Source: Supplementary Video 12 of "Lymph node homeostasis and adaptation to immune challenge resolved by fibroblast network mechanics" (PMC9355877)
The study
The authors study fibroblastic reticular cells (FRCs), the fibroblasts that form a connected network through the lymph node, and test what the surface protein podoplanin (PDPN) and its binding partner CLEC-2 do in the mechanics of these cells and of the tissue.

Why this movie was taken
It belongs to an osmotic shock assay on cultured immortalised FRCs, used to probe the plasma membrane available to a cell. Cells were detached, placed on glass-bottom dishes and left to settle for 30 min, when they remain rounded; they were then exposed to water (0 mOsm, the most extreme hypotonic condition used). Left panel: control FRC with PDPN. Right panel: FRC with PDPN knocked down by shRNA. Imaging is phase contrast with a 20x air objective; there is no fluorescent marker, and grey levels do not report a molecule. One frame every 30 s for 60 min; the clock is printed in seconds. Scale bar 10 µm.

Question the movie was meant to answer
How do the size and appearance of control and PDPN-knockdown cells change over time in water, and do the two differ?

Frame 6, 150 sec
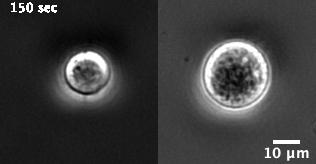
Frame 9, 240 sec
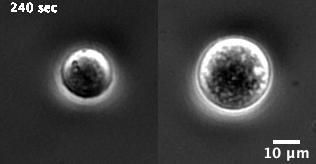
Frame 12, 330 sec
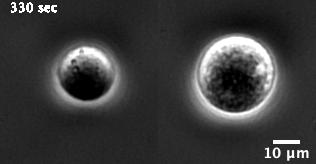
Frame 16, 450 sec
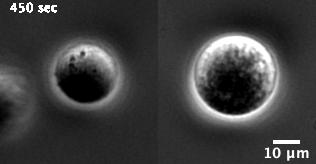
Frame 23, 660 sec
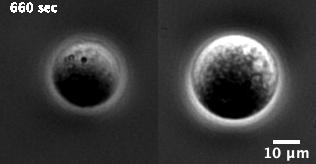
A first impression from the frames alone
Both cells swell at about the same radial speed, so the knockdown cell may have started already diluted. Seen in frames: from the noted diameters, the radius grows by about 0.9 µm (control, 17 to 18.5-19) and 1 µm (knockdown, about 25.5 to 27.5) between 150 and 240 s. Both gain about 1 µm between 450 and 660 s. Only near the end does the knockdown cell lag. Radial speed of a sphere equals water flux per apparent surface area. By 450 s the control has apparently diluted about 4.4-fold and the knockdown cell only about 1.8-fold. If both started isotonic in the same bath with equal permeability, the knockdown cell should take in water more than twice as fast per unit surface, but it does not. Inference: the knockdown cell was already swollen roughly 2-fold or more at clock zero, or has lower water permeability, fewer osmolytes or more counter-pressure. If pre-swollen by that much, its true expansion at rupture would be about 5-fold or more, close to the control's, and the apparent deficit in membrane reserve would largely vanish. Diameter errors near 0.5 µm make this rough.

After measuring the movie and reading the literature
Swelling speed does not show knockdown cell pre-swollen
Both cells (one of each kind) hold a roughly steady size for the first 90 seconds and then swell at similar average speeds, but those speeds cannot tell whether the knockdown cell had already taken up water, because the answer changes with where the small control cell's starting edge is drawn.

The tests that would settle this, an isotonic image of this knockdown cell or the bath tonicity in frames 1-3, cannot be run. What follows rests on one control and one knockdown cell.

The first reader argued that a more concentrated cell should draw water faster, so equal radial speeds mean the knockdown cell was already dilute. Measured frame by frame, equal speed is only an average: 0.42 and 0.39 µm/min over 120-780 s. The knockdown is 33% faster at 150-240 s, equal at 240-450 s and 34% slower at 450-660 s.

The argument needs the control's starting size, and that is the weak point. The unswollen control is a refractile disc of 13 µm inside a dark rim of about 16 µm. The rim is the edge that continues into later frames, but its fit scatters from 16 to 18 µm in the first frames. By the rim-to-halo edge the control is diluted 2.7-fold at 450 s, or 3.3-fold if it began at 15.5 µm, rather than 4.4-fold; the knockdown is diluted 2.1-fold.

I fitted the control's permeability at five starting diameters and predicted the knockdown curve. A control of 14 µm favours a knockdown cell pre-diluted 2-fold; 15.5 µm slightly favours 2-fold over 1.3; 16.1-16.6 µm favours 1.3-fold; 17.5 µm favours none. The knockdown curve alone barely constrains dilution. A permeability about 25-30% lower fits as well as mild pre-dilution. Every model predicts a speed ratio that rises with time, whereas the observed ratio falls, so something else, perhaps leak or counter-pressure, acts late. Equal average speed therefore cannot carry the inference.

The direct evidence leans the other way. The knockdown diameter is flat at 24.05-24.23 µm for frames 1-5, and swelling begins at about 130 s, close to the control's 110 s, after a jump in both backgrounds at frame 4. I infer that this is when water arrived. The control's bright disc does grow by about 0.4 µm over frames 1-3, so its baseline is less clean. A flat baseline excludes swelling in progress, not a cell resting in diluted medium. Fits that include the baseline prefer 1.3-fold, with both 1.0 and 2.0 worse.

In Video 10 (50 mOsm) a second knockdown cell also starts near 24-25 µm and swells faster than its control. Why these cells are large is unknown; two bodies after rupture hint at two nuclei, unproven.

The paper plots only d/d0 and concludes that membrane availability is unchanged, so there was no claimed deficit to explain. Size-independent water permeability is reported in COS-7 cells. The pre-swelling claim is unsupported, not disproved.

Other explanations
(a) KD pre-diluted about 2-fold or more, about 12%. For: if the control started at 14 µm, its permeability predicts the KD curve best at dilution 2 (rms 0.38-0.46 µm vs 2.26-2.46 at 1.0); at 15.5 µm, 2.0 is still slightly better than 1.3 (0.41-0.47 vs 0.54-0.59). Against: at 16.1-16.6 µm, 1.3 is best (0.22-0.25), with 2.0 at 0.67-0.99 and 1.0 at 0.50-0.91; at 17.5 µm, 1.0 is best (0.29-0.31). Also the flat baseline and the fast start (1.33, where 2-fold predicts 0.5-0.8).
(b) Lower KD water permeability (ratio 0.70-0.77) or mild pre-dilution (1.28-1.30), about 45% that one applies, overlapping the main explanation. The two fit about equally well and cannot be separated.
(c) Late slowing from solute leak or membrane and cortex counter-pressure, about 35% as a contributor; fits the falling ratio; not tested.
(d) Large because binucleate or a doublet: two lobes in frame 28, two compact bodies afterwards. No nuclear marker; a neighbouring sphere is in view. A lead only.
(e) Edge choice: the bright disc undersizes the refractile control and enlarges the reader's 4.4-fold vs 1.8-fold contrast. Shown, but the true edge is uncertain by about 1 µm and that alone moves the fitted dilution between 1 and 2.

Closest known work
Nearest: PMC3161049 (opened), COS-7 osmotic kinetics with the same water-flux equation; it states that up to 5-fold differences in initial isotonic volume had no influence on hydraulic permeability (data not shown there) and discusses a contrary V79 fibroblast report. Same: size-independent flux per area. Differs: milder shock, no PDPN, no knockdown. What is left as new here: nothing established.
PMC9355877 (opened, source): same assay, d/d0 only.
PMC7750460 (opened): CHO cells in distilled water swell into cell-vesicles with slow ruptures; near-instantaneous swelling, normalised volumes.
PMC2788708 (opened): myocytes at 0.02 tonicity; disrupting caveolae shortens time to lysis without a significant change in maximal volume.
PMC8649806 (title and abstract opening only): poroelastic volume dynamics.

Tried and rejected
First control tracker locked onto interior edges; replaced by an arc search with overlay check and a subpixel refit. The full-circle search failed on the KD cell, so the KD seed is from a check. Automatic tracking of videos 9 and 10 failed its overlays; by-eye kymographs used instead. Video 11 viewed only. My first report leaned on one simulated speed table with a fixed permeability; refitting permeability to the control at five starting diameters showed the conclusion depends on that diameter, so I withdraw the statement that the speeds reject 2-fold dilution. Slow bath exchange was allowed in all fits (fitted times up to about 50 s) and does not remove the ambiguity.

